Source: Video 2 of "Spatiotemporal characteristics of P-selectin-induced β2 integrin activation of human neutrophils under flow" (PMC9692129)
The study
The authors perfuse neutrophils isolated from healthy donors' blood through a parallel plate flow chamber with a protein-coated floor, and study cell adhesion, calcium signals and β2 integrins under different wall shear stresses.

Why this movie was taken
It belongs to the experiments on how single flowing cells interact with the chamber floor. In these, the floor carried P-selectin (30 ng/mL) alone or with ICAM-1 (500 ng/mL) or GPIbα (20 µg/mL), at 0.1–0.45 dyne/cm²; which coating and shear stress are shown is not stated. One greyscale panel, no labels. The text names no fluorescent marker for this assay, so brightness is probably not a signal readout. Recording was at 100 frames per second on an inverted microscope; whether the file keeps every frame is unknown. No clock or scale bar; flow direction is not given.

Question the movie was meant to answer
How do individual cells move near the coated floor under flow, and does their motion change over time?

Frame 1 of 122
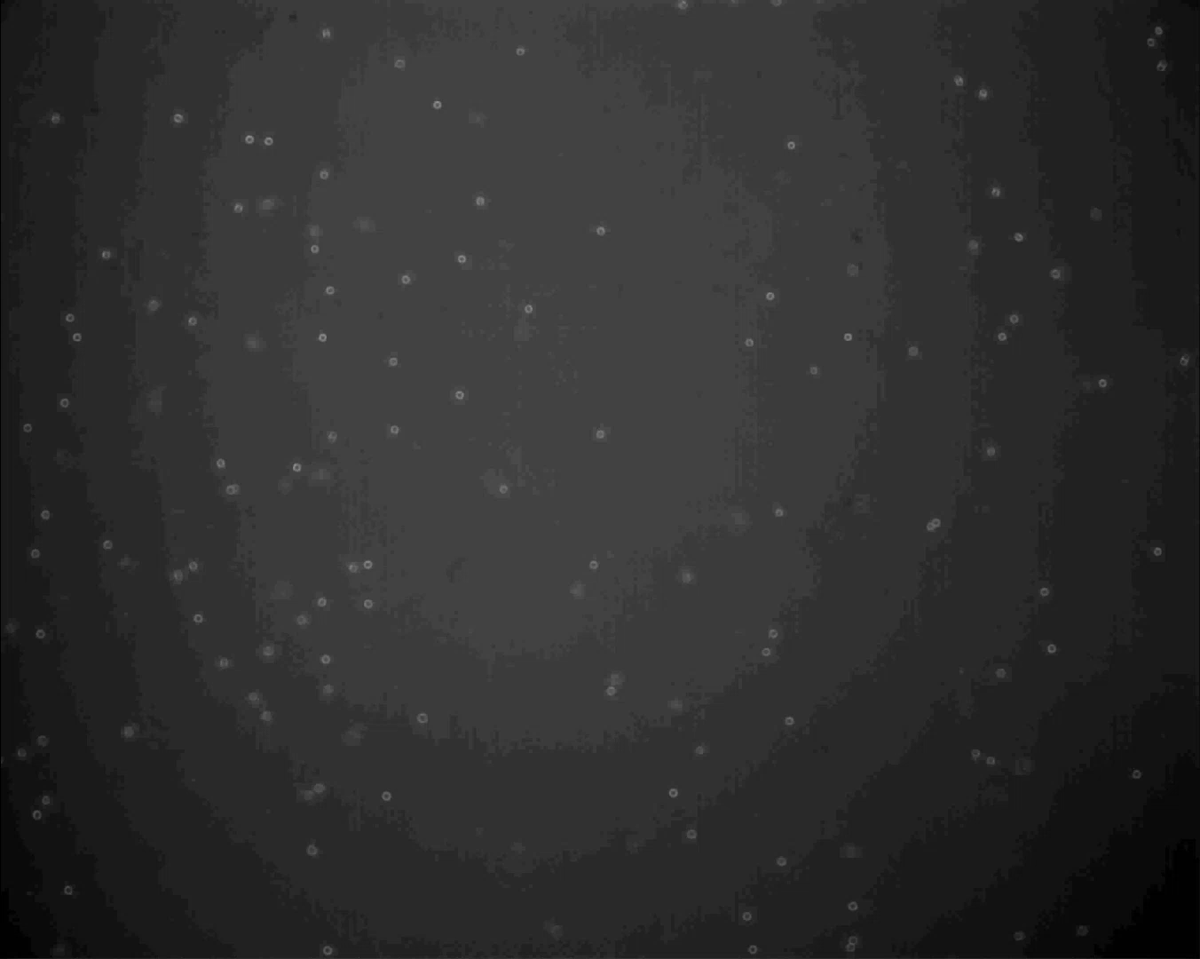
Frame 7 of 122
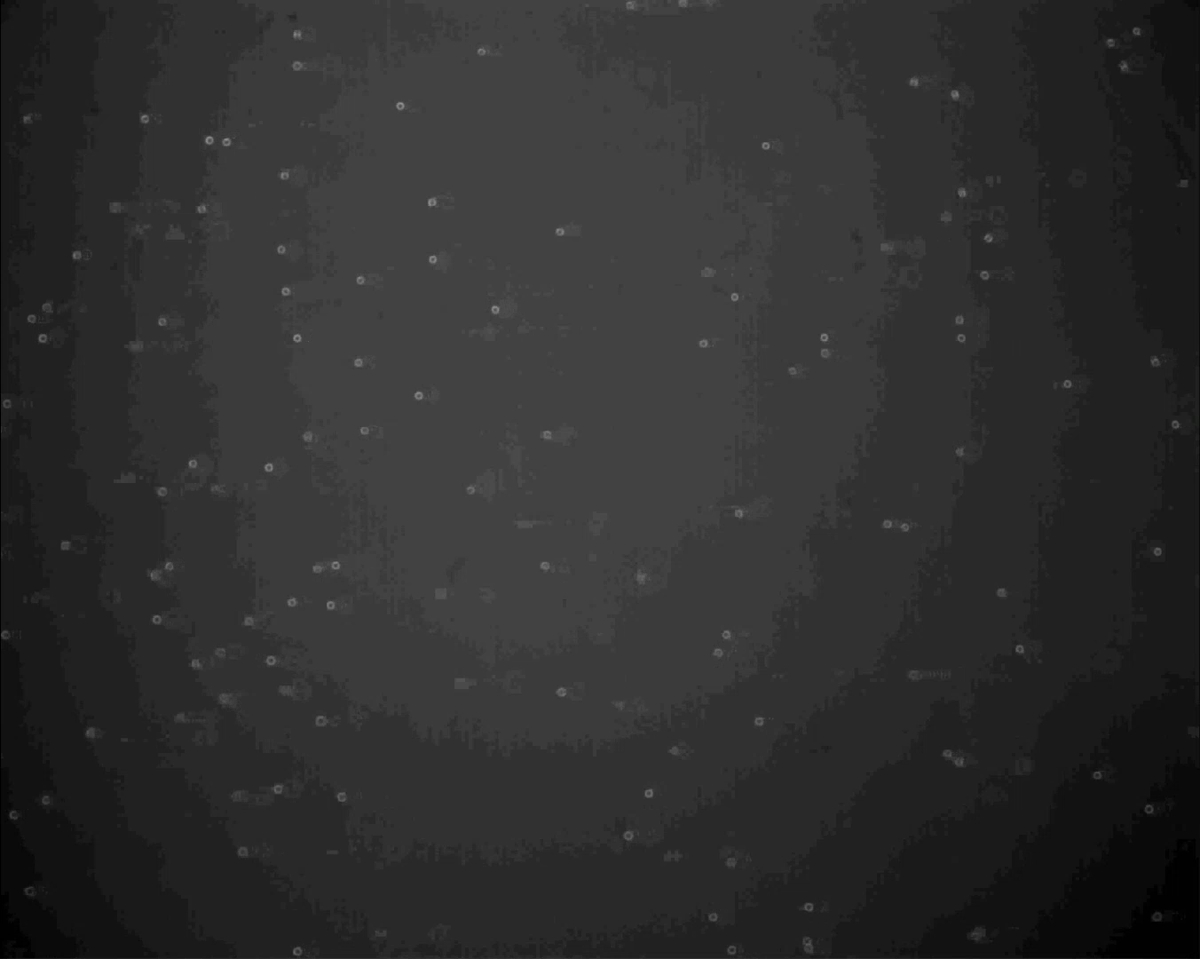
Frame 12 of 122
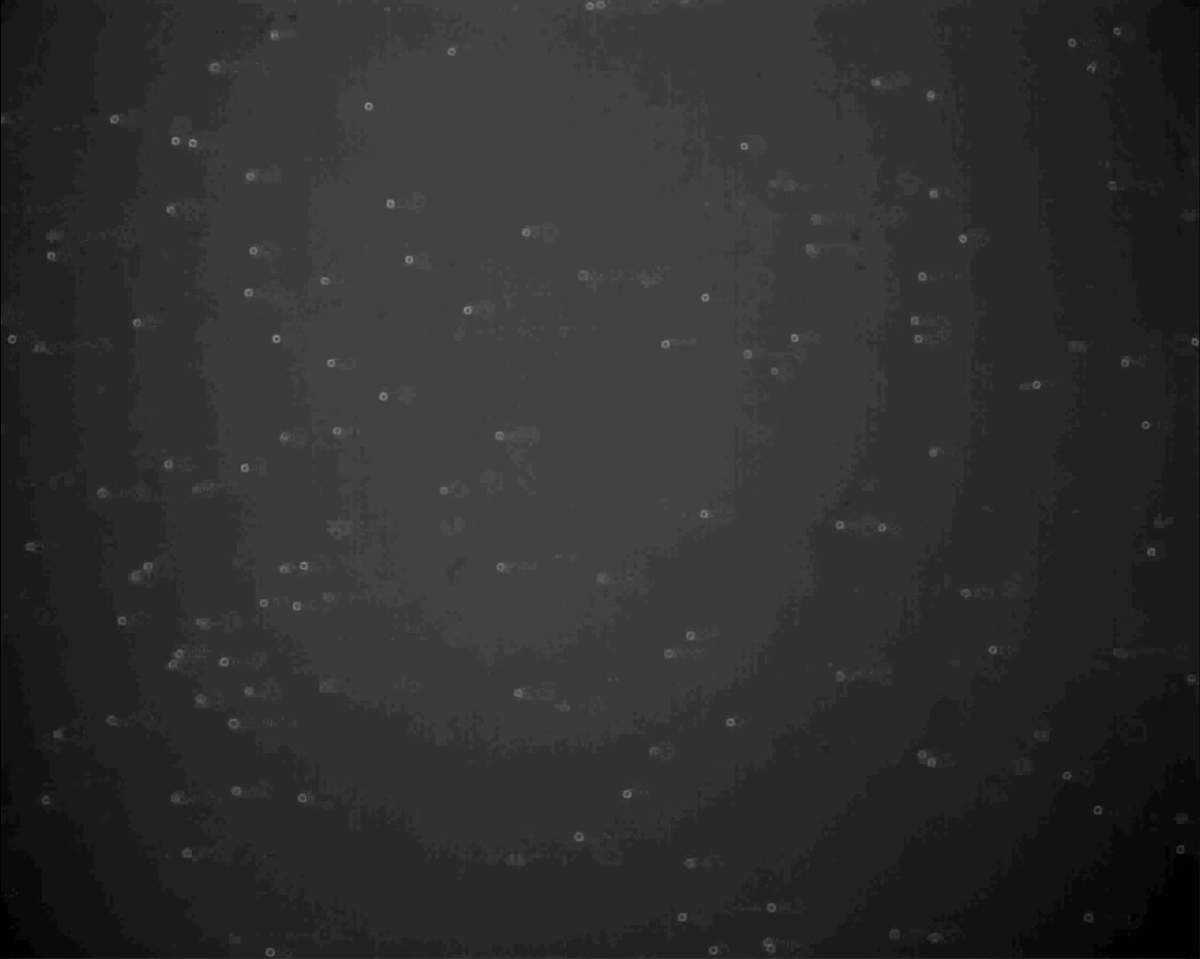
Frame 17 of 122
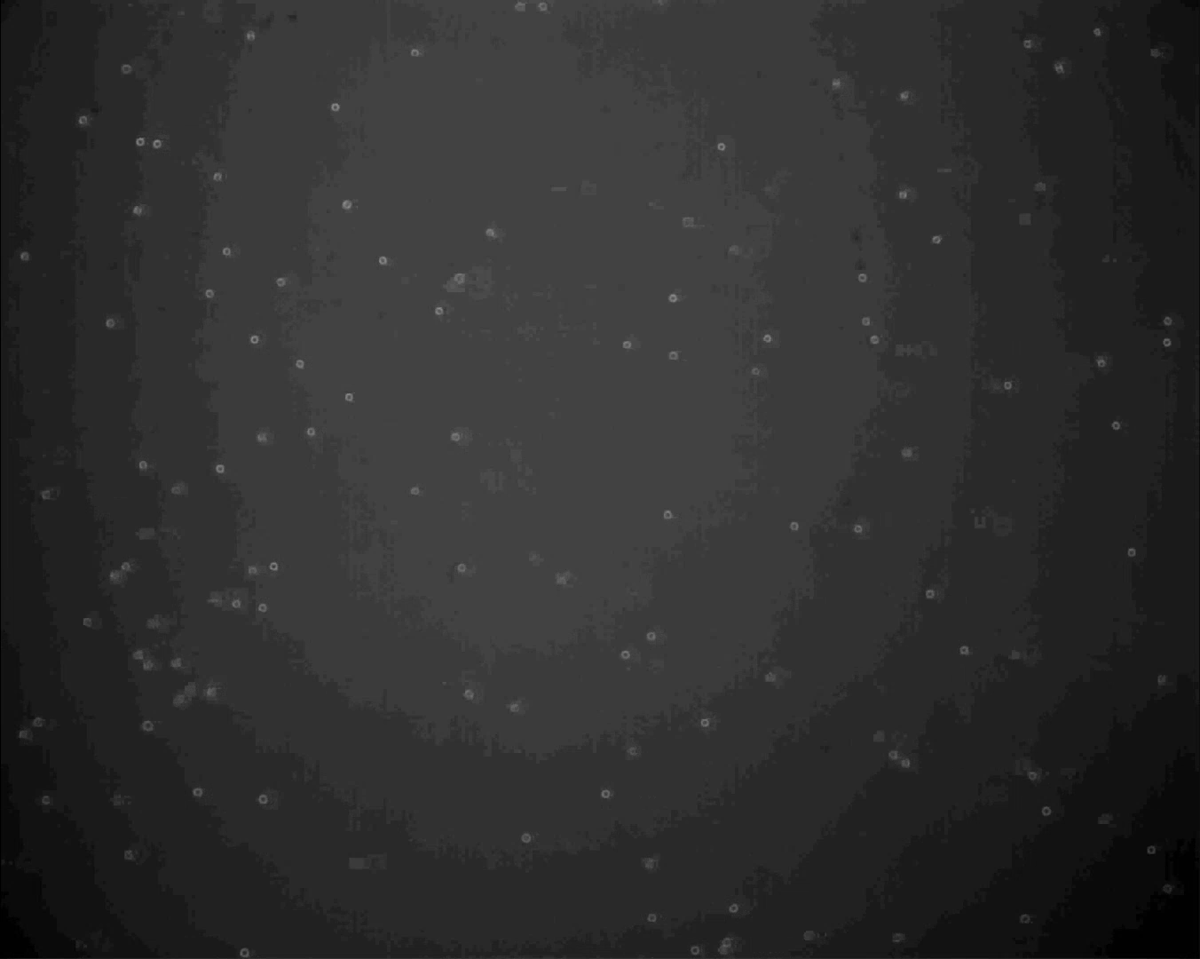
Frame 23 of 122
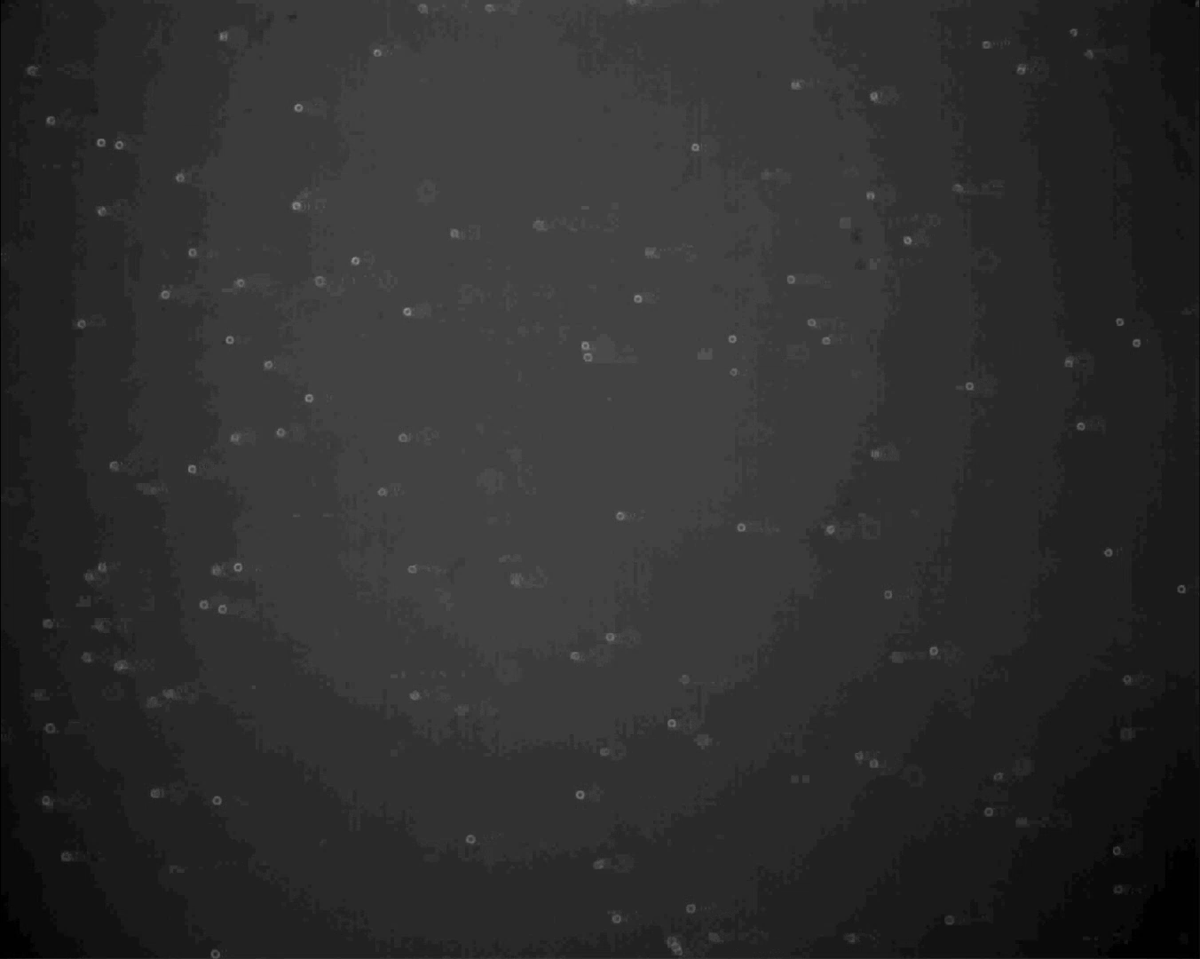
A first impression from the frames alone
Holds are concentrated in a few neutrophils that tether more than once. The notes record about ten cells caught or braked among roughly a hundred in view at a time, yet three of them are held or falter in two separate episodes with free drift between, and a fourth slips and grips again. If every near-floor cell were equally likely to tether, so many repeats would be surprising. The inference is a stickier subset: more or better-placed PSGL-1, prior activation, or simply cells riding closest to the floor. This heterogeneity is not covered by the summary.

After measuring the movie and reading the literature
A few neutrophils catch the floor twice
Among 164 tracked neutrophils flowing over a sticky floor, nine were stopped 13 times and four of them twice, somewhat more repeats than equal chances would give, though slow travel near the floor explains part of it and only one repeat survives the strictest count.

What cannot be tested comes first. The movie carries no stain for adhesion molecules and no measure of height, and the only other movie is a calcium recording of a single cell. The cause of repeated stops is therefore inferred.

What is seen: neutrophils drift leftwards and a few stop briefly. I tracked every bright cell against the median drift, as the file's steps are uneven. By hand-checked count there were 13 holds in 9 of 164 cells, and four of the nine were held twice. Three of the four give unbroken kymograph lines; the fourth, on the bottom edge, was checked by eye.

Is four more than chance? Equal chances per free frame predict 0.55 repeaters (P=0.0003). Allowing capture to depend on drift speed predicts 1.18 (P=0.007). Twelve automatic settings gave two to five repeaters. Ten kept P below 0.04 after speed correction; two that required long holds gave 0.13.

The excess is fragile. One hold was under way at frame 1, one is a four-frame falter, one is a regrip after a slip. Without these one repeater remains, and chance suffices (P 0.29-0.57). Re-capture after release was 8.7 times first capture in slow cells on the base count, but 4.7 times with P=0.21 on strict events. The pattern was also noticed before it was tested.

Drift speed matters. All 13 hand-checked holds are in the 75 slower cells, which supply about half the free frames. This is not absolute: a dim fast cell, left out of that count, also braked, and automatic detection puts one or two holds in faster cells. Slow drift as a sign of closeness to the floor is established hydrodynamics.

Beyond drift, a sticky subset would fit cells 16 and 42, whose holds lie over 400 pixels apart. Priming would fit the quick regrips of 106 and 81. Uneven coating is hardly tested: two slow cells passed any hold site. None can be chosen from four cells.

The source paper's tether figures pool stops by event or give a tethered share, and I found no stops per cell. It argues from conditions of brief stops to single bonds; unequal cells might weaken that step (inference). The nearest paper opened is a simulation that already notes unequal receptor counts. What is new is a small per-cell count in one movie: a modest case of a known kind.

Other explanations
1. Chance plus unequal time near the floor. For: strict counts give P 0.29-0.57, strict re-capture P=0.21; the idea came from seeing these same repeats. Against: base count P=0.007 and ten of twelve automatic settings P below 0.04 after speed correction. About 45%.
2. Stable sticky subset (more PSGL-1, or activation during isolation). For: holds of 16 and 42 are about 450-470 px apart with free drift between. Against: no stain, one movie; one of 16's holds opens the movie and one of 42's is a four-frame falter. About 22%.
3. Memory or priming by the first hold. For: 106 and 81 regrip after 21 and 9 frames. Against: 16 and 42 wait about 90 and 80 frames. Cannot be separated from 2 here. About 12%.
4. Uneven coating. Only 10 other passes were made over the hold sites, 2 by slow cells (none stopped), so this is hardly tested. Could fit 106 and 81 (holds 108 and 33 px apart in one lane), not 16 or 42. About 10%.
5. Tracking swaps. Against: continuous kymographs for 16, 42, 106, frames for 81. Under 5%.
6. Collisions with neighbours. Neighbour distance at onset was mostly 19-120 px, reference median 53 px. Possible for 81 and 63 only (9-15 px). About 5%.
These overlap with the slow-drift explanation.

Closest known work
Nearest opened: PMC4474963 (passages read). It simulates neutrophils tethering on P-selectin, varies receptor number and start position, and notes heterogeneity of receptor counts among neutrophils; more receptors gave firm adhesion, fewer gave slightly shorter tethers. Same: cell differences affect capture behaviour. Differs: simulation, no count of repeat captures in real cells.
PMC9692129 (source, opened): same assay; tethered share and event lifetimes, not repeats per cell.
PMC8230032 (opened by keyword only): review of neutrophil tethers; matched passages were mostly references, nothing on repeats.
PMC5491521 (abstract only): re-attaching tethers in bacteria, a different system.
PMC5291781 (abstract only): calcium in firmly adhered neutrophils, not repeats.
Left as new: a per-cell count of repeat stops corrected for drift speed, in one movie. Ten searches covered openly licensed titles and abstracts only.

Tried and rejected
Identity swaps: rejected for 16, 42, 106 and 81. Uneven frames: drift normalised to the median step. Compression ghost 140 dropped; edge tracks 31 and 62 dropped. Weak or unclear slowdowns 36, 91, 98, 111 kept out of the base count; with them P is 0.005-0.022. Hand-picking of events: repeated with twelve automatic settings. "No fast cell is caught": rejected, as 98 is a fast cell that braked. "Nine times more re-capture": not robust, 4.7 times and P=0.21 on strict events. Broken tracks: six ended mid-field, one merge. Surface hot spots: too few passers. First hold leaves the cell slower: seen in 16 only. Video_1: not comparable.

